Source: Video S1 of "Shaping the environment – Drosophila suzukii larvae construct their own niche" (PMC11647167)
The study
D. suzukii females lay eggs through the skin of ripening fruit. The authors study how the young larvae develop in and interact with blueberry, using infested fruit, chemical measurements and behavioural assays, with D. melanogaster for comparison.

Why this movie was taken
It belongs to the free-digging assay, in which a first-instar larva is put in a starting hole in a thin, transparent gel (1% agarose with 10% blueberry juice, in a 12 mm well) and watched as it behaves freely. Here, recently hatched D. suzukii larvae were first kept for 1 h on agarose plates containing the fluorescent dye sulforhodamine, washed, placed in the apparatus and recorded with a fluorescence stereomicroscope. Single panel, greyscale; the display appears inverted, so that darker means more dye signal (inferred from the frames, not stated). The round outline at upper right is probably the starting hole (not labelled). No clock or scale bar is visible in the frames supplied; frame interval and duration are not stated.

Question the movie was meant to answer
Where is the ingested dye, in the larva and in the surrounding gel, and does this change over time?

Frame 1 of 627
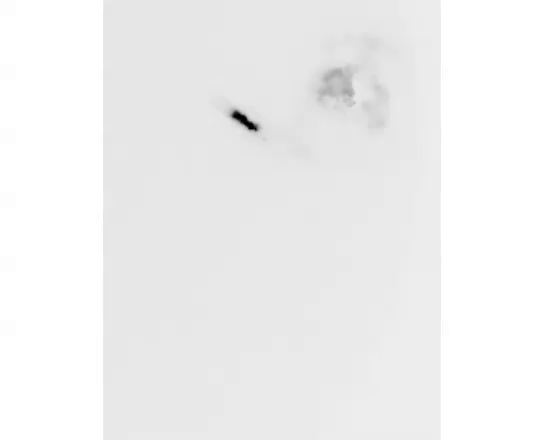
A first-instar *D. suzukii* larva has to open a path through fruit flesh while feeding on it, and the juice gel stands in for that flesh. In drosophilid larvae generally, mouth hooks scrape the food, a pharyngeal pump swallows it, and peristalsis moves it through the midgut and hindgut to the anus. Fluid can also leave at the front, as saliva or regurgitated gut contents. Sulforhodamine is a polar dye that probably crosses the gut wall poorly, so it should mark the lumen and anything the gut releases. Because the larva fed on dye before the recording, new dye in the gel would have to come from the animal, by mouth, by anus or as residue on its cuticle.

The larva is already outside the presumed starting hole, and its dye is concentrated in one short, slightly lobed stretch, most likely packed midgut; the rest of the body is almost unlabelled, so head and tail cannot be told apart. Some dye has already left the animal: weak, patchy signal lies in and around the hole, and a very faint streak extends from one end of the larva, perhaps marking its earlier path. One frame cannot show how either deposit formed.

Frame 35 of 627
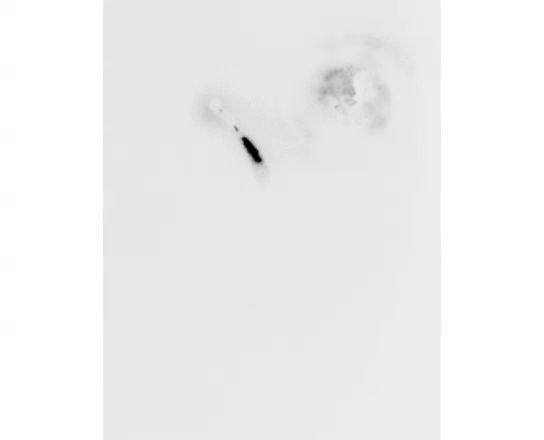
The larva probably dug steeply into the gel and then came back up and left, so the dye traces a short digging bout. It bent toward the end opposite the faint streak, and its packed gut almost vanished, leaving only a weak ring. It then reappeared as a compact, round mass at the same spot. Such a quick return argues against emptying and fits a gut tipped end-on and carried deeper, where juice and gel would dim its signal. The streak stayed put while the larva was down, which supports reading it as earlier track.

The larva has now moved away, leaving a small, clear pit surrounded by a diffuse halo of dye that was absent at the start. The animal therefore probably released labelled fluid while digging, though mouth and anus cannot yet be separated. Its direction of travel puts the head at the end away from the pit, so the small dye spots trailing behind the midgut may be hindgut contents or fresh excreta.

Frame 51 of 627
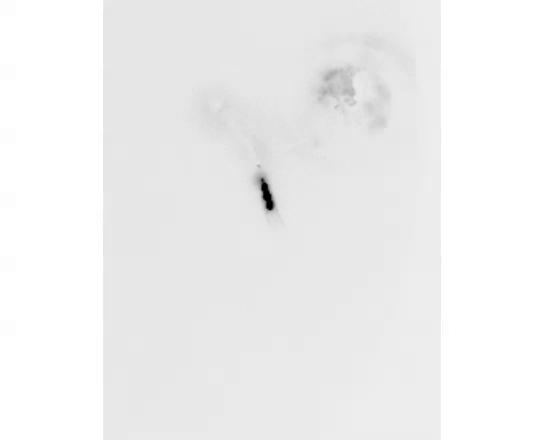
The larva is now probably defecating in small doses, leaving dyed fluid in the gel as it moves on. While it crawled away from the pit, a grey cloud appeared at the hind end of its packed midgut. The animal moved forward and the cloud stayed behind as a pale patch, so this dye had left the body. The larva then nearly stopped, and a second cloud has now formed at the same end. Until it too is left behind, it could still be fluid inside the hindgut.

Rear release fits peristalsis pushing liquid through the hindgut and out of the anus, though it does not show which end made the halo at the pit. That halo and the first patch have weakened and blurred, as expected for a small dye diffusing through dilute agarose. The midgut stays strongly labelled, but its signal is saturated, so the amount each pulse removes cannot be judged. One trailing spot keeps pace with the larva, fitting hindgut contents or dye stuck to the tail; another stays by the pit, so it was shed.

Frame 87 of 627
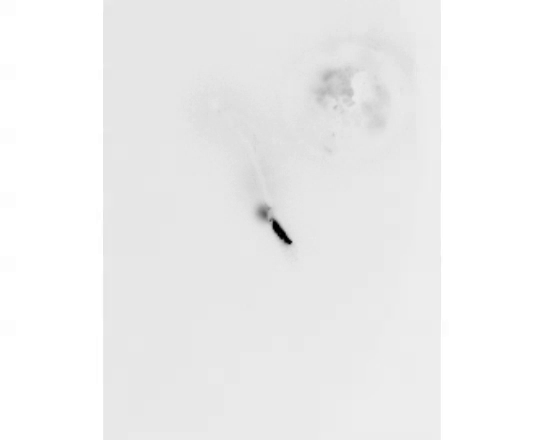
The larva is still releasing gut fluid in separate pulses from its hind end as it tunnels. The earlier second cloud faded while the animal barely moved, so it either dispersed or was drawn back. A new cloud then formed at the same end, and it spread into a pale patch that stayed behind as the larva advanced. Another, much denser one now lies beside the tail just as the larva turns. Pulses with quiet gaps between them fit a hindgut that fills and then contracts, rather than steady leakage. No comparable cloud forms at the front, so these releases are probably defecation; oral release too weak to see remains possible.

The labelled midgut keeps nearly the same width throughout, and bulges only where a cloud gathers against its hind end. It is about a tenth shorter once the dense pulse has come out, which may reflect contraction or some loss of contents. Its signal is saturated, so this change does not measure emptying. A thin pale line through the stained gel follows the larva's route and is probably its tunnel, with dye spreading into the gel on both sides.

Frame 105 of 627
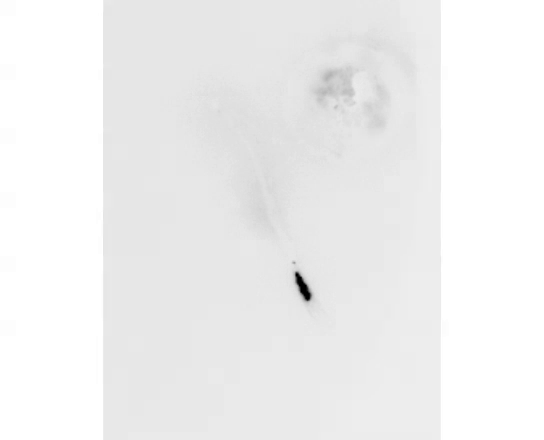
The larva is between defecations: it tunnels straight on for about two midgut lengths and no new cloud forms at either end. The dense cloud stayed where it was shed as the tail pulled away, so this dye had left the body. It then paled and stretched into a smear along the track, as expected for fluid drawn out behind the tail and diffusing into the gel. Continued crawling without release argues that body movement alone does not squeeze dye out, and fits a hindgut that must refill first.

Most of the new smear lies on one flank of the pale tunnel line, probably because the larva was turning when it released the fluid. The line itself stays pale, so little dye seems to remain in the tunnel. The small spot follows the midgut at a nearly constant distance, which favours hindgut contents or dye stuck near the anus. Faint signal ahead of the midgut moves with the animal, so it is probably the front of the body rather than regurgitated fluid.

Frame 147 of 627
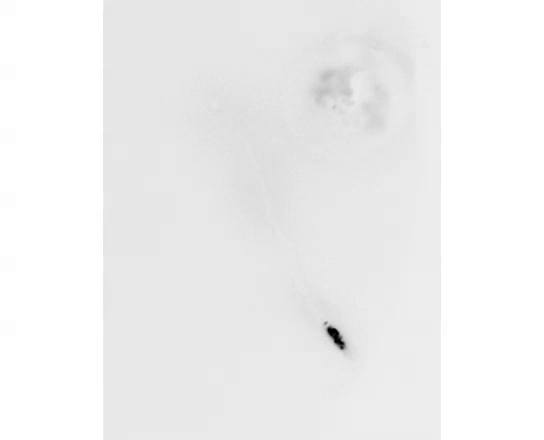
The larva ends its quiet spell with another rear release, then stops advancing and starts working the gel locally. A compact cloud forms beside the tail and stays behind as the animal crawls on, paling into a patch, as the earlier pulses did. A weaker haze then appears at the tail and is also left behind, probably a smaller pulse.

The larva next bends sharply toward one side and then backs up and straightens, so its midgut returns about to where it was before the bend. Drosophilid larvae often probe and retreat like this while scraping food, though the mouth hooks are not resolved here. A very faint curved trace remains ahead, where the front end had turned; it could be disturbed gel, a short side tunnel or a little oral fluid.

The small spot reverses with the animal and now sits closer to the midgut, which fits a shortened body and a spot in or on the tail. The older smear has faded almost into the background, as diffusion would predict, while the midgut stays heavily labelled.

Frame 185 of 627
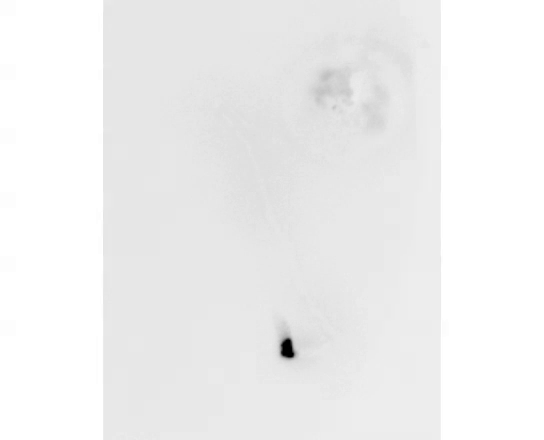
The larva gives up its forward tunnel and digs in a tight turn, reorienting by more than a right angle while making little net progress. It first bends until its gut is almost perpendicular to the old track, advances a short way, lingers, and then swings its front end back toward the gel it has already crossed. Such turning fits local probing or feeding, though the mouth hooks remain unseen.

The haze ahead of the midgut becomes denser and rounded, then swings round with the animal, leaving no comparable patch where it had been. Most of it is therefore probably the front of the body, carrying some dye or lit by scatter from the bright gut; a little oral fluid, or fluid held around the head, is still possible. A brief haze at the rear leaves at most a faint trace, so no strong defecation pulse is evident. The midgut looks shorter and smoother, which fits contraction or a tilt deeper into the gel rather than emptying. The trailing spot is no longer distinct.

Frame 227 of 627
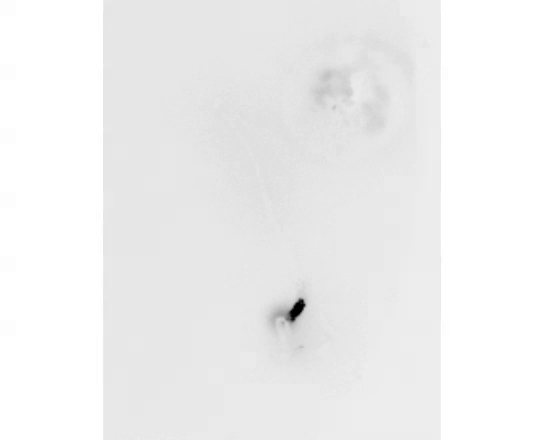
The larva resumes rear release as it completes its turn, shedding a weak pulse and then a much stronger one. Dye first gathers at the hind end of the midgut, and as the animal moves off it stays behind as a pale patch. The larva then bends again, and a dense cloud appears behind it within the last few frames, again consistent with a hindgut that contracts in bouts. The midgut becomes round and then slender but stays densely labelled, so tilt and body stretching explain its shape better than emptying.

The new dye outlines a pale, hooked line that matches the larva's turn, strengthening the idea that the tunnel stays pale while dye enters the surrounding gel. The small trailing spot reappears, then is lost near the cloud; a fleck lower down may be shed material, but its origin is unclear. The faint front end now points toward the older track, so the larva has nearly reversed course and may re-enter gel it already opened.

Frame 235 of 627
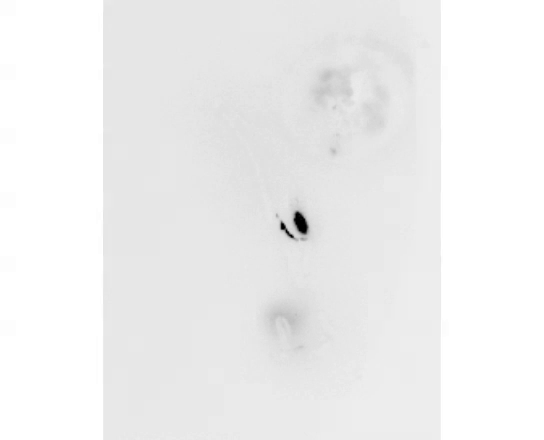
The larva leaves its turning site and heads back beside its older track, covering ground in bursts as though the gel there were already opened. Its dense rear cloud stays behind, paling and spreading around the hooked tunnel line, so this was another shed pulse.

A thin, beaded strand now appears abruptly, curving from behind the midgut forward along one flank. It first lies close beside the gut, then swings outward toward the older tunnel line as the animal advances. It keeps sharp edges, unlike the diffusing clouds, and its beads shift with the larva, so it is probably gut fluorescence reflected from the older tunnel's wall. An attached thread of excreta is also possible; a displaced gut loop fits less well, because the strand changes its distance from the gut so quickly.

A small spot also strengthens just outside the hole, far from this larva. It jumps by about half a midgut length while the dye inside the hole stays fixed, so a reflection off the hole wall is more likely than seeping dye.

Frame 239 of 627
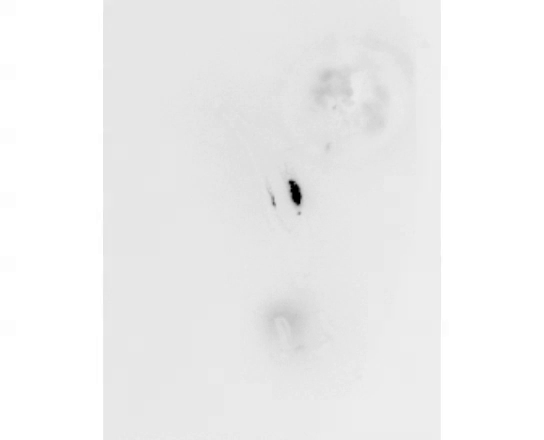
The larva is pushing on beside its older track without releasing dye: it makes most of its advance at the start of the interval, then almost stalls, and no fresh cloud forms at either end. The midgut lengthens slightly and looks knobbly, consistent with crawling strain and peristalsis. The small spot is again distinct just behind it, as expected if some dye remains in the hindgut or at the anus. The last shed cloud keeps paling around the hooked tunnel.

The beaded strand shortens and weakens into a separate streak well to the side of the midgut, along the older tunnel, with only a faint curve trailing behind. This strengthens its reading as gut fluorescence reflected from the tunnel wall, though a shed thread is possible. The spot outside the hole shifts again while dye in the hole stays fixed, which argues against seepage and favours a reflection off the hole wall over a second larva.

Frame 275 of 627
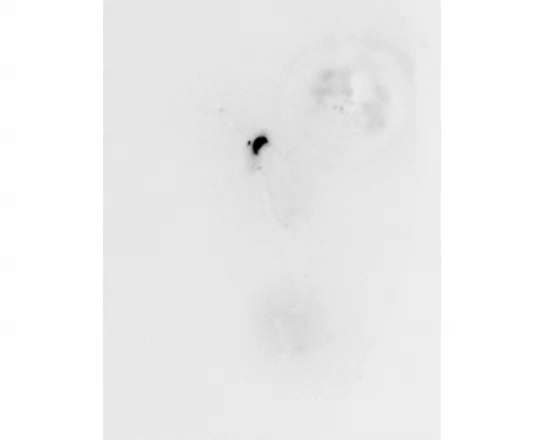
The larva stops advancing, shifts back and forth, then crosses to the older tunnel and digs there in a tight turn. Its midgut first shuttles over only part of its own length, then moves quickly to the new site. There the weakly labelled haze, probably the front of the body, swings from ahead to one side and curls around, while the gut rounds up and bends into a bean. This fits a strongly flexed or tilted animal rather than emptying. The haze now on the inner side of the bend could be head or released fluid.

No dense rear pulse is left behind, but a pale patch and a speck remain where the larva lingered, so it probably shed a small dose there before moving off. The older cloud around the hooked tunnel loses about half of its remaining contrast.

The flank streak's dense beads vanish from the old site and reappear beside the gut at the new one, leaving a faint tunnel line. That strengthens the reflection reading and argues against a shed thread. The spot outside the hole also fades and shifts as the larva moves, so it is more likely a reflection than a second larva.

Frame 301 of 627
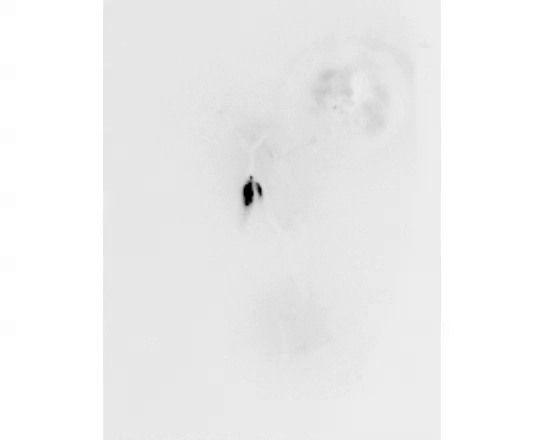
The larva widens its work site into a forked tunnel by repeatedly digging out and backing up, then starts out once more from the fork. It first drives out from the bend, stretching its midgut, but soon returns to the same place. There it lingers, its gut changing from blunt wedge to oval as the body flexes or tilts, before advancing again by about one and a half midgut lengths. A pale Y-shaped line is now exposed behind it; its two short arms probably record separate probes from one shared passage, as might help a larva loosen and sample more food.

A faint, diffuse halo surrounds the Y and is strongest between its arms, so the animal probably lost some dye there, although no dense pulse is seen and the releasing end is unclear. The weak haze leads the midgut on both outward moves, which supports reading it as the front of the body.

The split in the gut signal is probably a tunnel-wall reflection, since the second streak appears abruptly alongside. The midgut remains strongly labelled.

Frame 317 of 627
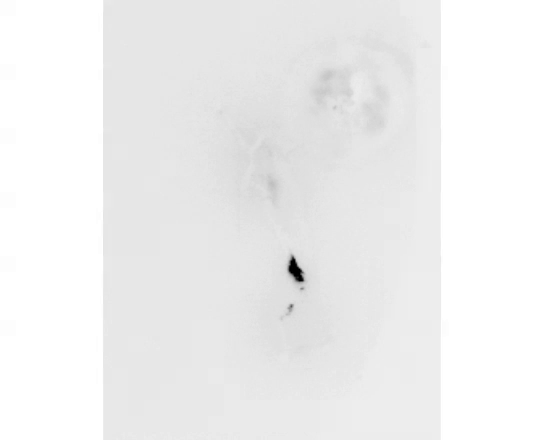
The larva goes back to its work site before leaving it: it advances only slightly, backs up about one midgut length toward the fork, then shifts into the neighbouring passage and runs quickly down it. While it is back in the stem, its midgut shrinks to a thin, weak streak, then returns as a dense oval, so the gut was probably tilted, deeper or partly hidden rather than emptied. Its later run, about three midgut lengths, takes it toward the older hooked tunnel, and reusing opened gel probably lets it travel faster than digging.

A pale patch now lies where the larva had paused in the neighbouring passage, so it shed a modest pulse there, probably from the anus as the tail passed.

Sharp beads appear beside the gut near the fork's stem, then vanish, while another streak appears ahead near the hooked tunnel. Both are probably reflections from tunnel walls, although a little oral fluid ahead cannot be excluded.

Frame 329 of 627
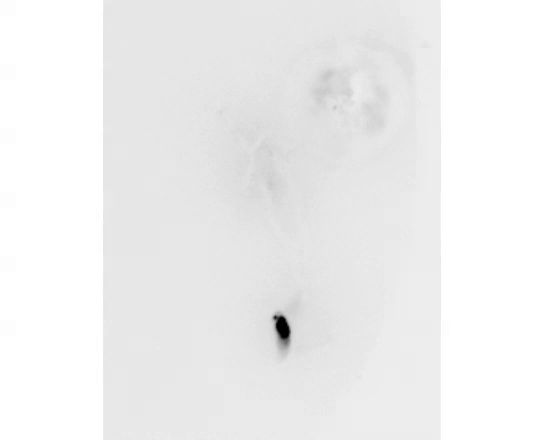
The larva slows beside its old hooked tunnel, then bends sharply and slips into it, probably re-entering gel it has already opened. It advances little at first while the weak haze ahead of its midgut curves toward the hook. The midgut then swings the same way and follows quickly, and the haze now points along the old passage, which again fits the front of the body steering ahead of the gut.

During the turn the midgut shrinks to two small dense spots, then returns as a full oval, so it was probably tilted or partly hidden rather than emptied. A soft streak stays behind at the bend and pales, consistent with a modest release as the tail left, probably from the anus.

The beads ahead change shape as the larva approaches, and another spot appears on a distant arm of the hook and then vanishes, which favours tunnel-wall reflections. The small bar trailing the gut at mid-interval could be a reflection or hindgut dye.

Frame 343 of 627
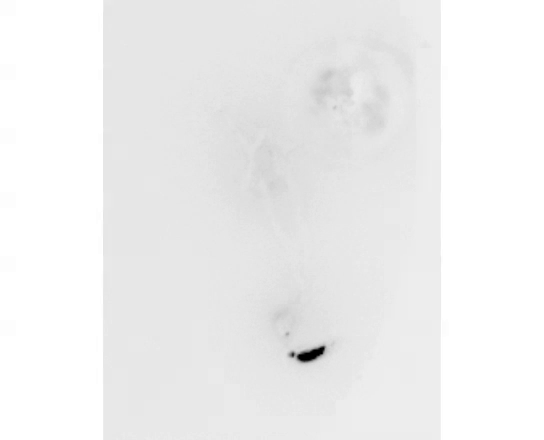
The larva first works in place, then swings into a sharp turn and sheds another modest dose of dye. Its midgut barely advances at first, while the haze ahead lengthens and then shrinks, as if the front of the body were extending, then withdrawing or tilting. The gut backs up slightly, then moves quickly forward as a ragged, two-lobed mass and straightens into a slender rod nearly perpendicular to its previous heading. Strong flexion of the body around a full gut would explain this shape change, though a wall reflection may add to the lobes.

A pale, ring-like halo remains where the gut had paused, so dye entered the gel around a clearer space, probably the passage the body had occupied. Its position behind the departing tail favours defecation. Two small, sharp spots lie between the halo and the tail; they could be shed material, dye at the anus or reflections from the tunnel wall. The larva now lies along a faint line visible before it turned, so it is probably reusing opened gel.

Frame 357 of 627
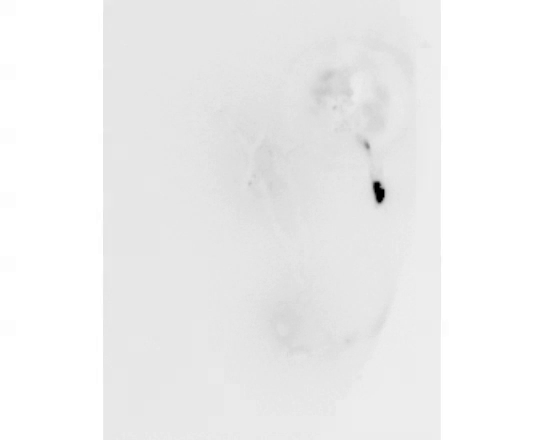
The larva stops digging locally and runs about seven midgut lengths back toward its starting hole, losing a little dye on the way. It advances slowly at first, then speeds up several-fold where its route meets a faint curved boundary, and turns sharply along it. The boundary's gentle, regular curve suggests the edge of the well, so this is probably the gel margin. Such speed, with no pale tunnel line behind the last stretch, suggests crawling in an open gap or over the surface, though an older passage is possible.

A thin, patchy dye trail follows the first part of this route and persists as it blurs, so it was left in or on the gel, probably by weak rear release. The last stretch shows almost no deposit, so fast crawling alone does not force dye out.

The sharp spots near the turning site stay put as the tail leaves and then vanish, so they were probably wall reflections. New spots at the hole and the distant fork are probably reflections too, while the haze ahead fits the front of the body.

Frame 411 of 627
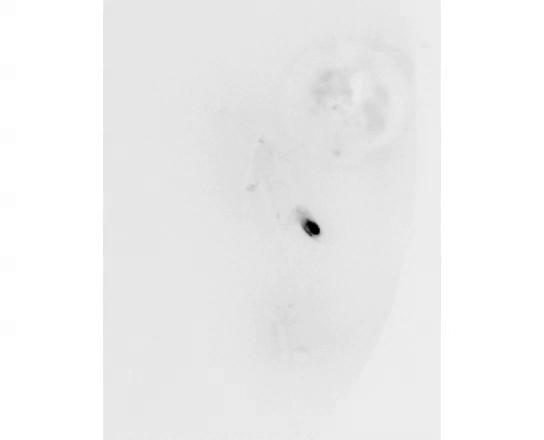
The larva makes an excursion toward the starting hole, then returns quickly to gel it has already worked. Near the hole it disappears completely, with its old deposits still visible, then reappears almost where it was last seen. Its gut could not have emptied and refilled so fast, so it probably left the field or moved behind the hole wall. Remote spots at the hole and fork vanish and return with it, strong support for reflected gut fluorescence rather than shed dye.

It next covers about seven midgut lengths in one quick run back to the lower halo, turns into the earlier passage and heads toward the fork. There it nearly stops and slips back slightly, perhaps to dig or feed. A faint smear stays where it paused near the hole, suggesting a weak release, but no dense rear pulse follows. The haze ahead of the midgut thickens slightly yet stays attached, fitting the front of the body; oral fluid remains possible. The earlier margin trail has faded, as diffusion predicts.

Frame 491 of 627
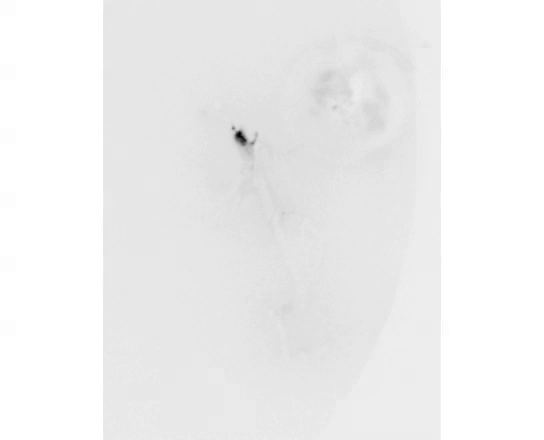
The larva moves among gel it has already worked and its edges, then dives out of sight beyond the fork and comes back, losing very little dye. It makes an excursion of about four midgut lengths beyond the old tunnel, returns, then lingers beside the fork. There its gut changes from a round mass to a more slender rod, fitting a curled or tilted body that straightens. It next moves quickly past the fork, and within a short time its dense gut fades to a few specks. It stays that way for about ten frames before reappearing closer to the fork. So fast a loss and return fits a steep dive or concealment, not emptying.

No dense pulse is shed, but a small speck with a faint halo stays where the larva passed on its return, so a minor release is likely. Older halos keep fading while a broad, pale passage leading to the fork becomes clearer, perhaps widened by repeated use.

The gut is now ragged with thin prongs, which tilt and wall reflections explain well. The remote spot near the hole vanished as the larva left, again fitting a reflection. The haze toward the fork could be the head re-entering the passage or fresh rear fluid.

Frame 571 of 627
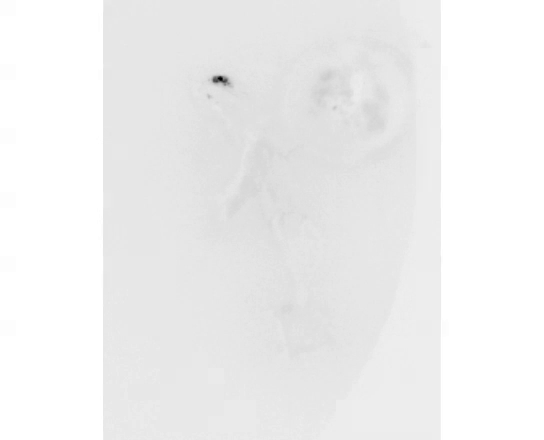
The larva makes one more pass through its forked tunnel, sheds a weak dose of dye there, then leaves and works toward less-used gel. Its dense midgut first runs down one arm with the weak haze ahead. Little haze stays behind at the fork, so the haze seen there last time was probably the head re-entering rather than rear fluid. The larva pauses at the arm's far end, then backs out to the junction. The grey band beside the pale passage now reaches toward that pausing place and outlasts the visit, so this dye is in the gel, although it is far weaker than the early pulses. Defecation is likely, but the releasing end was not seen.

The gut next vanishes several times except for a few faint specks, each time returning as a ragged or mottled mass beyond the fork, probably after steep digging or concealment. The larva moves farther out along a thin pale line, then shifts sideways with little net progress. Its gut now looks small and two-lobed, with less than half the strongly labelled area it had in the fork. Tilt and depth probably explain much of this, but since no full oval has returned, partial emptying remains possible.

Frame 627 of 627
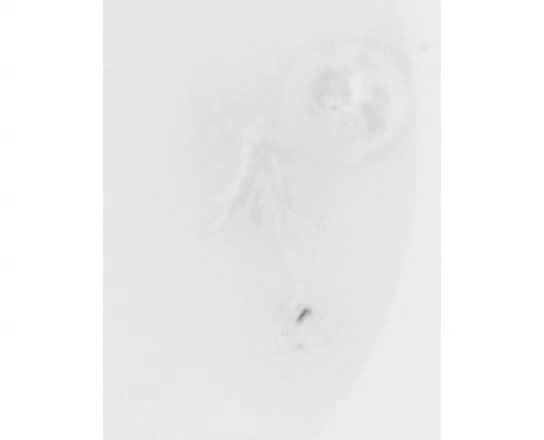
The larva returns to its old tunnels, perhaps sheds one last weak dose of dye and ends the recording still working in reused gel. Its midgut reappears as a single oval just past the fork, but only its core is dense: the strongly labelled area is about 60% of what the gut last showed inside the fork, and it shrinks again afterwards. The gut may therefore hold less dye than before, although depth, tilt and bleaching could produce the same change.

An angular patch flashes across the fork's arms, well to the side of the departing tail, and is almost gone two frames later, which fits reflection from the tunnel walls. A grey band there darkens slightly and persists to the end, so a little fluid may also have entered the gel as the larva passed.

The larva then runs quickly to the hooked tunnel, where a sharp curved streak appears and vanishes, again fitting reflection. It turns back, then twice goes beyond the end of the hook and returns, its gut fading in and out as if it were diving briefly. No dense pulse follows, and the gut finally looks thin and weak. Overall, the visible dye stays mainly in the gut, with small, intermittent and mostly rear releases spreading into the gel; oral release remains unproven.

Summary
A *D. suzukii* larva tunnels through juice gel carrying a gut full of swallowed dye, and releases small doses of it. Times are frame numbers because no clock is shown. At frame 1 most dye fills a short stretch, probably midgut, with older deposits in the hole. By frame 35 the larva had dug a pit and left a halo. From about frames 36 to 147 it tunnelled away, shedding separate clouds from its hind end, which probably reflects hindgut filling and contraction. The clouds stayed behind and blurred as dye diffused. It turned sharply by frame 185, released stronger pulses by frames 227–235, then returned to older gel and opened a forked work site (frames 275–301). Afterwards it mostly reused passages, with modest releases (by frames 317 and 343), a fast run toward the hole along the gel margin (by frame 357), a brief disappearance there (frames 361–371) and a probable dive beyond the fork (frames 479–489). Later releases near the fork were weak (by frames 571 and 627). After about frame 521 its strongly labelled gut area never fully recovered, through depth, tilt, bleaching or partial emptying.

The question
The movie answers partly. In the larva, dye stays concentrated in the gut, probably midgut (frames 1, 147, 275, 343), though less is visible late. In the gel, it appears as local deposits along the route that fade and spread: halos at frames 35 and 343, rear clouds at frames 51–105 and 227–235, and weak bands beside the fork at frame 627. The gel inside the nearby margin also darkens slightly and gradually, while the area outside it stays constant and the far side of the field does not darken. This fits dye spreading from the work sites better than exposure drift, although the change is tiny. Sharp streaks and remote spots that come and go with the larva are probably reflections. Release was mostly rearward, so probably defecation. Oral release is unproven because the mouth is unresolved, and saturation and depth prevent measuring how much dye left the gut.

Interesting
1. Rear release comes in pulses, about 15 to 25 frames apart early on (near frames 37, 51, 69, 87, 113 and 131), with no matching pulses at the front. Crawling between them leaves little dye (frames 91–111), and so does much of the fast run (frame 357). Hindgut contractions may set the timing: in *D. melanogaster* larvae, hindgut and anal sphincter contract every 38 s, and silencing the PDF motor neurons stretches this to 94 s (PMC4244571). I am fairly confident of the pulses, less of the cause. Record *D. suzukii* with a clock and at higher magnification, and test whether pulses follow hindgut contractions.

2. The larva repeatedly returns to opened gel and works from a fork (frames 301, 343, 571, 627). This could save digging or let it feed on gel altered by its excreta. Reuse is fairly certain; its benefit is a guess. Offer empty artificial tunnels, with or without larval excreta, and track choice and speed.

3. Tunnels stay pale while dye flanks them (frames 235, 627). Released fluid may soak into the walls, possibly carrying gut enzymes or microbes into fruit; *D. melanogaster* larvae do secrete amylase onto food, and more onto harder gels (PMC3742157). Alternatively, an open gap simply fluoresces less. I am moderately sure of the pattern, unsure of the cause. Use confocal sections with small and large dyes, and a fluorogenic enzyme substrate in the gel.

